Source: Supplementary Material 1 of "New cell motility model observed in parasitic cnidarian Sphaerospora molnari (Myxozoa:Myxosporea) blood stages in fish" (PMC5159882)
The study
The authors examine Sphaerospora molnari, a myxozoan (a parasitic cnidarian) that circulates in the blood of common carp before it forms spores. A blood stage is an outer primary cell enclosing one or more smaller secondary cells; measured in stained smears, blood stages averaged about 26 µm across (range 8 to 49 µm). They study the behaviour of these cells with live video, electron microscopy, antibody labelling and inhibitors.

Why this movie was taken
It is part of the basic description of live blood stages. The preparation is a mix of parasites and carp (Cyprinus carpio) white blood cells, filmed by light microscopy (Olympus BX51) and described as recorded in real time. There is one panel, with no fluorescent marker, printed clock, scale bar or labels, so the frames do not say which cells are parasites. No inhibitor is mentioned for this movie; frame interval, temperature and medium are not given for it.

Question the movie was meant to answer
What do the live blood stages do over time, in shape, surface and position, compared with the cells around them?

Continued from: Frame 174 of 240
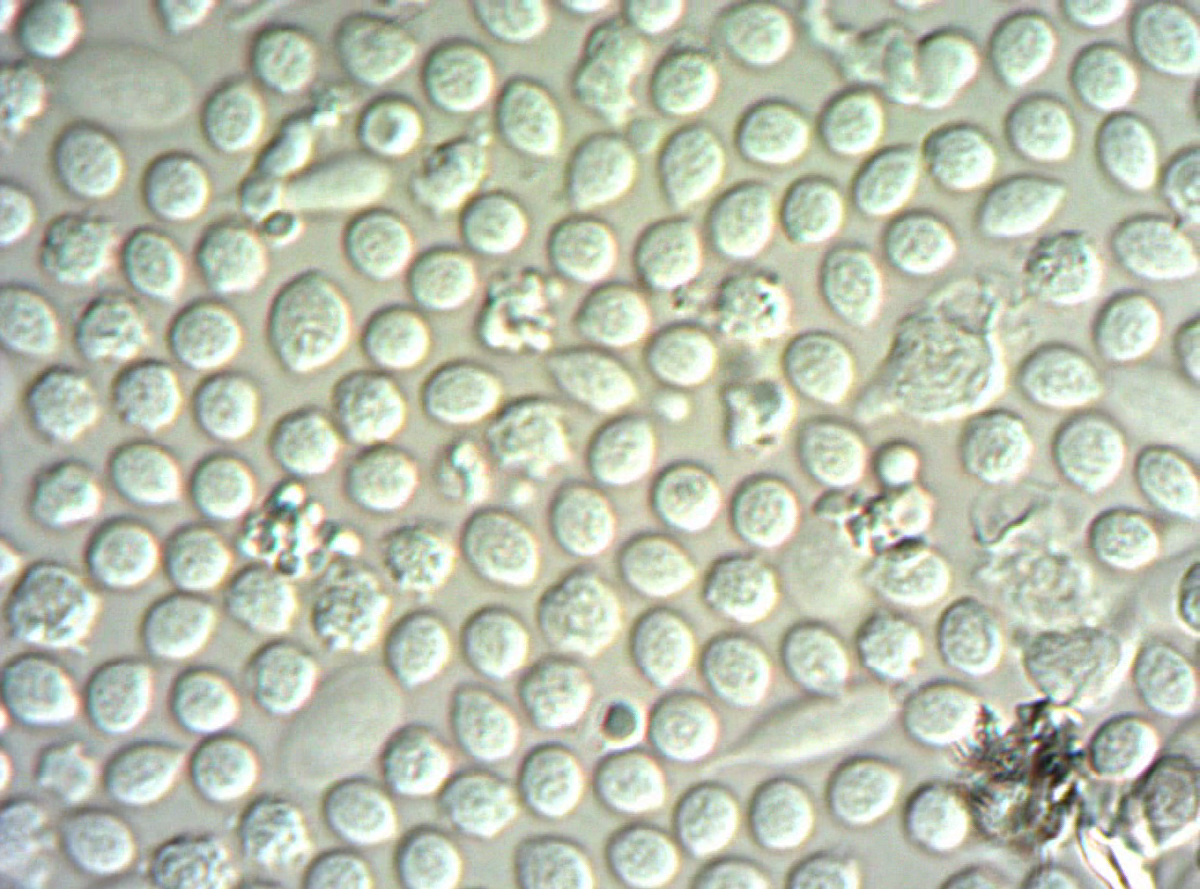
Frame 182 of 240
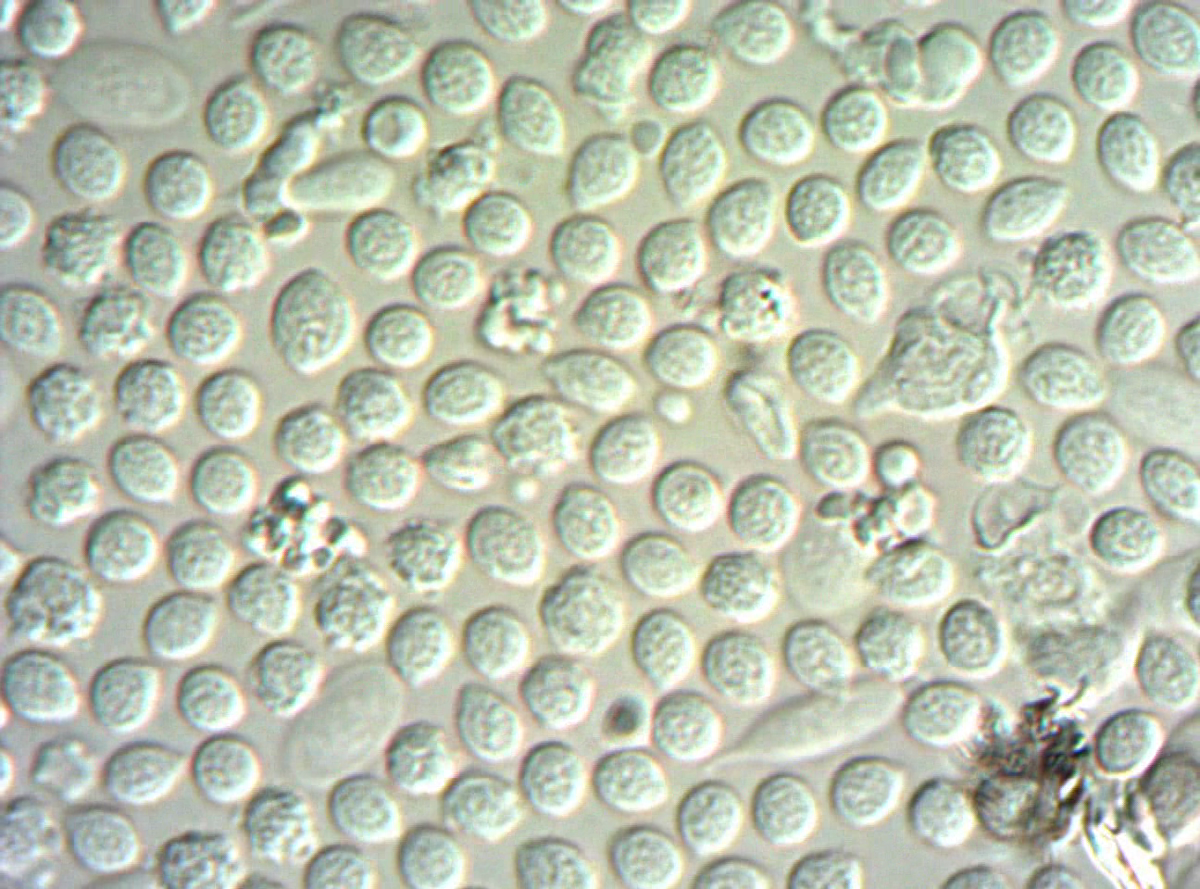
The larger candidate parasite quickly undoes its crumpling, so the tightly folded state is again a passing phase of a flexible primary cell. Its faceted packet opens into a broad, squarish sheet in one frame and lengthens into a horizontal, streaked oval by two frames later. Probably the cortex relaxes and the stored membrane folds spread out. The cell then turns clockwise to a steep diagonal and narrows around a lengthwise groove, which could be a fold or a tilt toward edge-on view.

The smaller cell swings from upright to nearly flat, also clockwise, but mostly before the larger one starts its turn. Its sharp ridge then softens into a pale lens with a crease near one end. This difference in timing argues against a shared current or trigger.

The larger cell turns about its own middle. Neighbouring leukocytes keep their shapes and places, and neither parasite gains ground.

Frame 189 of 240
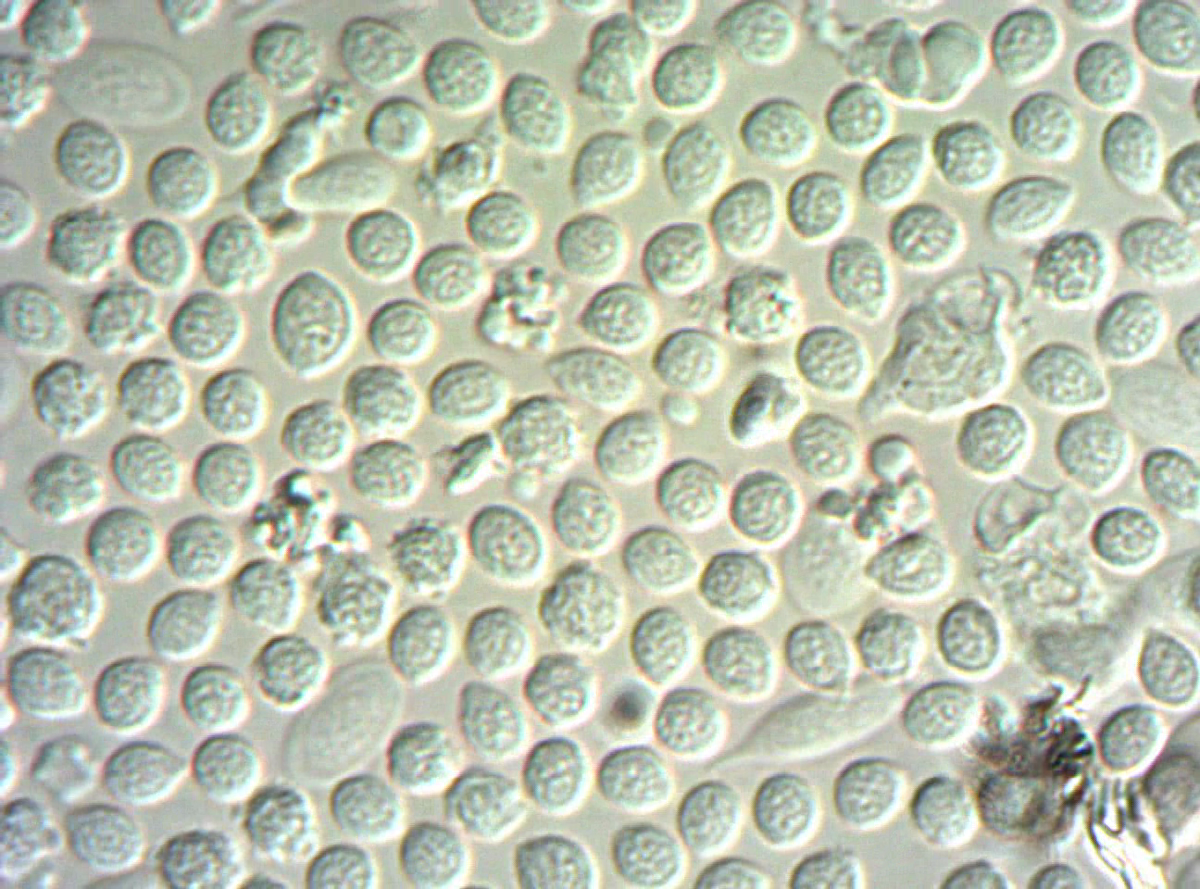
Both candidate parasites gather up again, and the larger one shows that the primary cell can shorten along its length as well as fold across it. It first turns from its steep diagonal to upright. Its lengthwise groove then widens into an arch with two bright prongs at one end, and within about two more frames the cell becomes a compact, creased body. It re-expands into a smooth oval with a dark face and bright rim, leaning the opposite way. Tilt toward end-on view could explain some shortening, but the splayed prongs suggest a sheet curled into a trough, probably by contraction of its cortex.

The smaller cell creases slightly earlier, passing from pale lens to wedge, dark blade and short upright packet, before lengthening into a slim diagonal rod. This second near-coincident crumpling leaves a shared trigger possible, though the offset and separate routes still favour independent activity. Nearby leukocytes keep their shapes and spacing, and neither candidate gains ground.

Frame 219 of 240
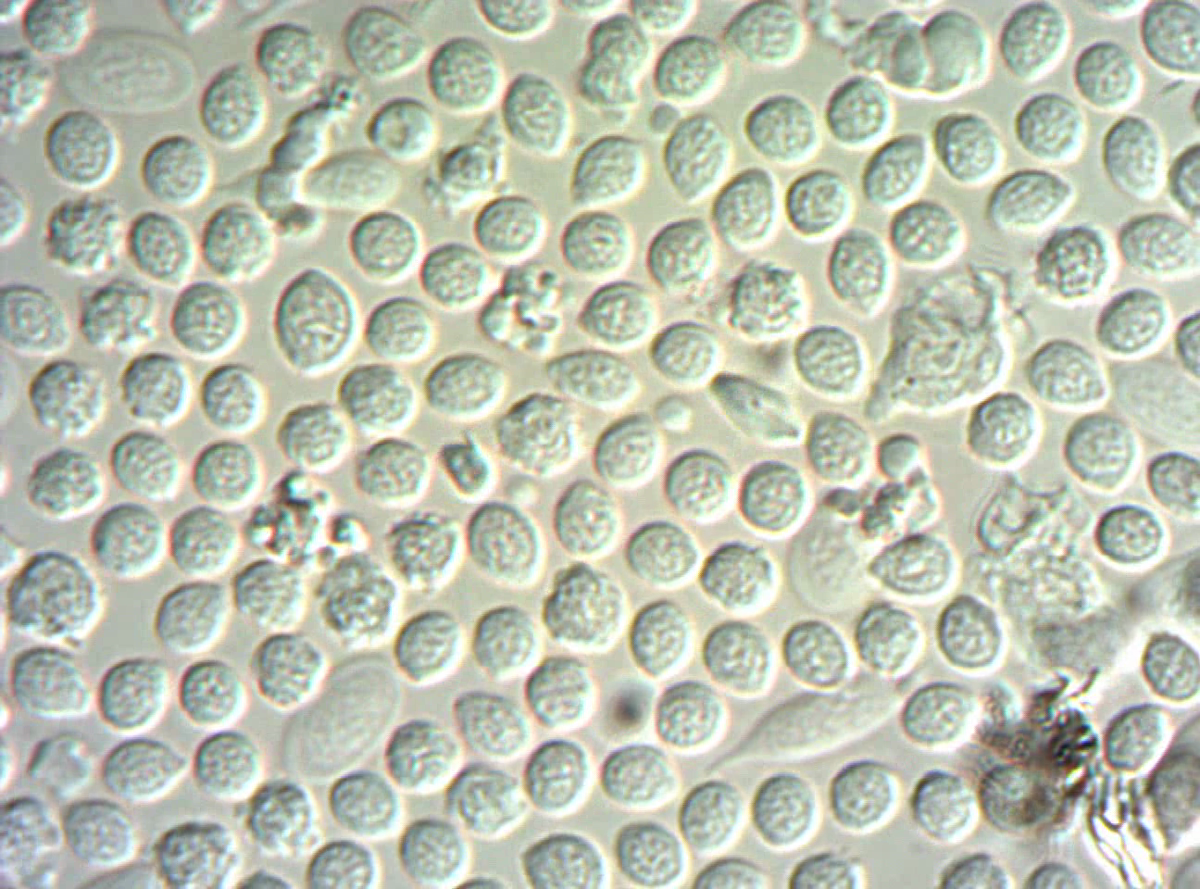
The two candidate parasites now turn and fold out of step, which weakens the shared trigger I left open. Early on, the larger turns counterclockwise from one diagonal through upright to the other, while the smaller turns clockwise by more than a right angle, through horizontal to upright. Later, when the larger is a dark, hooked packet with a projecting prong, the smaller is still an elongated, creased oval; by the time the larger has reopened into a slim, pointed spindle, the smaller has shortened into a squarish packet. Each primary cell therefore probably works its own surface on its own schedule.

The larger cell begins with two horn-like folds, spreads into a long oval, shortens with a thin spike, then becomes a pale, creased sheet and a sharp-edged crescent. The crescent's thin end frees itself as a tail, swings round to stand off the opposite corner of a dark, hooked packet, and folds back along the body, all in about a dozen frames. The rounded side of the cell and a central granule stay put meanwhile, so this looks like a membrane fold moving relative to the body, beyond simple rotation. The hook opens out within five frames, so it is reversible folding rather than damage.

Rounded leukocytes keep their shapes, and neither parasite travels.

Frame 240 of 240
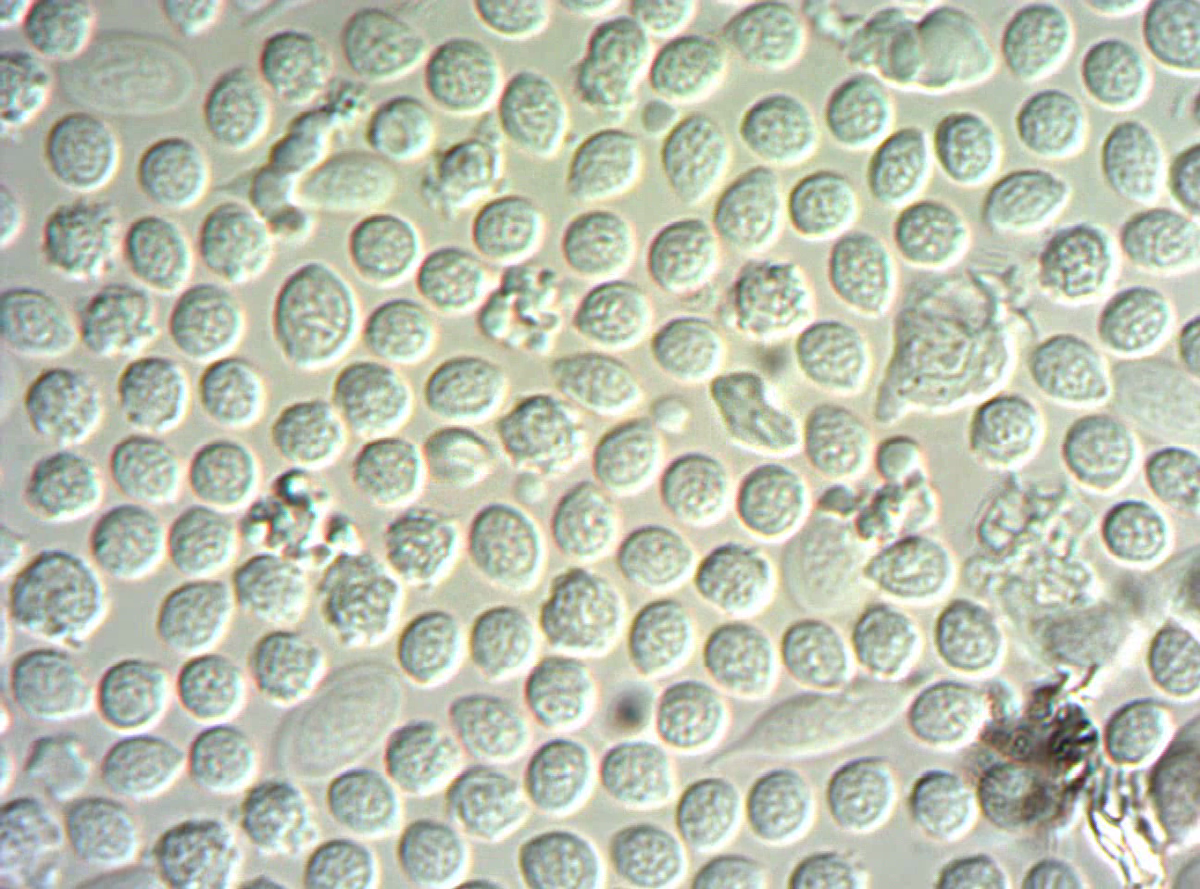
Both candidate parasites are still folding and reopening on their own schedules as the movie ends. The larger spreads from a spindle into a broad, creased sheet, then becomes a smoother oval that turns clockwise from horizontal to steep. It draws up into a dark, faceted packet with short prongs and, within three frames, extends again into a waisted strip with a notched end. So quick a recovery suggests the primary cell regathers a conserved surface, probably by cortical contraction and release.

The smaller cell's packet carries a thin spike pointing toward a neighbouring leukocyte for about eight frames, longer than most of its folds last; it may be a fold seen edge-on or a brief attachment. The cell then opens through a ridged form to a pale, rounded sheet, narrows to a dark-edged half-moon just as the larger is most compact, and broadens around a bright crease.

Between the first and last parts of the movie each cell's centre has shifted by only about a tenth of a leukocyte diameter, and the rounded leukocytes remain stable. The movie thus supports continuous, self-generated folding and turning on the spot; actin's role and parasite identity remain inferred.

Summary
A *S. molnari* blood stage is a primary cell carrying secondary cells, so its outer surface must do any moving. In this mixed preparation, two cells among mostly resting carp leukocytes continually fold that surface and tumble in place. Their pictures lose about half their likeness within two frames, while rounded leukocytes stay about 95% alike. Thin membrane folds stand off the margin and vanish within a few frames: a fin on the larger cell swings about 110 degrees round the edge by frame 6, several projections come and go at 117-122, and a prong sweeps to and fro at 206-218. Some early shape change is viewing angle, but hollowed profiles (69), a deep crease (79-80), crumpling into new corners (83-93) and a gaping C (103-104) require bending. Turning reverses within one cell (24-43, 122-141), and the two cells turn in opposite senses at 146-160 and 189-196. Neither travels. Actin is the likely driver, from other work on this species; nothing here tests it. Times are frame numbers, because the interval is not given.

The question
The movie answers much of it. The candidate blood stages continually fold, unfold and turn where they are, while rounded leukocytes keep their shape and relative position apart from small shifts shared by the field. Between the first and last parts of the movie each candidate's centre shifts only about a tenth of a leukocyte diameter. Shape and position are therefore answered well for these two cells. For the surface, folds clearly appear and are withdrawn; whether they travel over the surface or are carried round by a turning body is less certain, although at 206-218 the fold moves while the rest of the cell stays put. This fits the non-directional tumbling driven by membrane folds described for the species (PMC10861503). Parasite identity still rests on behaviour, since the cells are unlabelled, little larger than leukocytes, and show no definite secondary cells.

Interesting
First, crumpling reverses within a few frames. This could mean that the primary cell keeps a constant membrane area and gathers it by contraction. I am fairly sure of the reversibility, not of the cause. Folding and turning may also be separable: knocking down one *S. molnari* actin stopped the rotation while folds kept forming (PMC10861503). High-speed volumetric imaging with a membrane dye would measure area; actin and myosin inhibitors, scored separately for folds and rotation, would test the driver.

Second, vigorous turning yields no travel. The motion may stir fluid, hinder leukocyte attachment (proposed in PMC6501462), or become locomotion only against a surface or in flow. The lack of travel is clear; the function is a guess. Tracer beads, leukocyte-adhesion assays and microchannels could separate these.

Third, some other cells also remodel, but over tens of frames. A lobed cell near the edge of the field goes from overlapping rounded lobes at frame 1 to three at 93 and two large, smooth ones at 240, the large ragged body smooths its margin, and a broad, pale body below it rounds out a blunt veil after about frame 93. These are probably blebbing or spreading leukocytes, although a different parasite stage is possible. My confidence in any identity is low. Parasite-specific antibody, a viability dye and longer tracking would distinguish them.

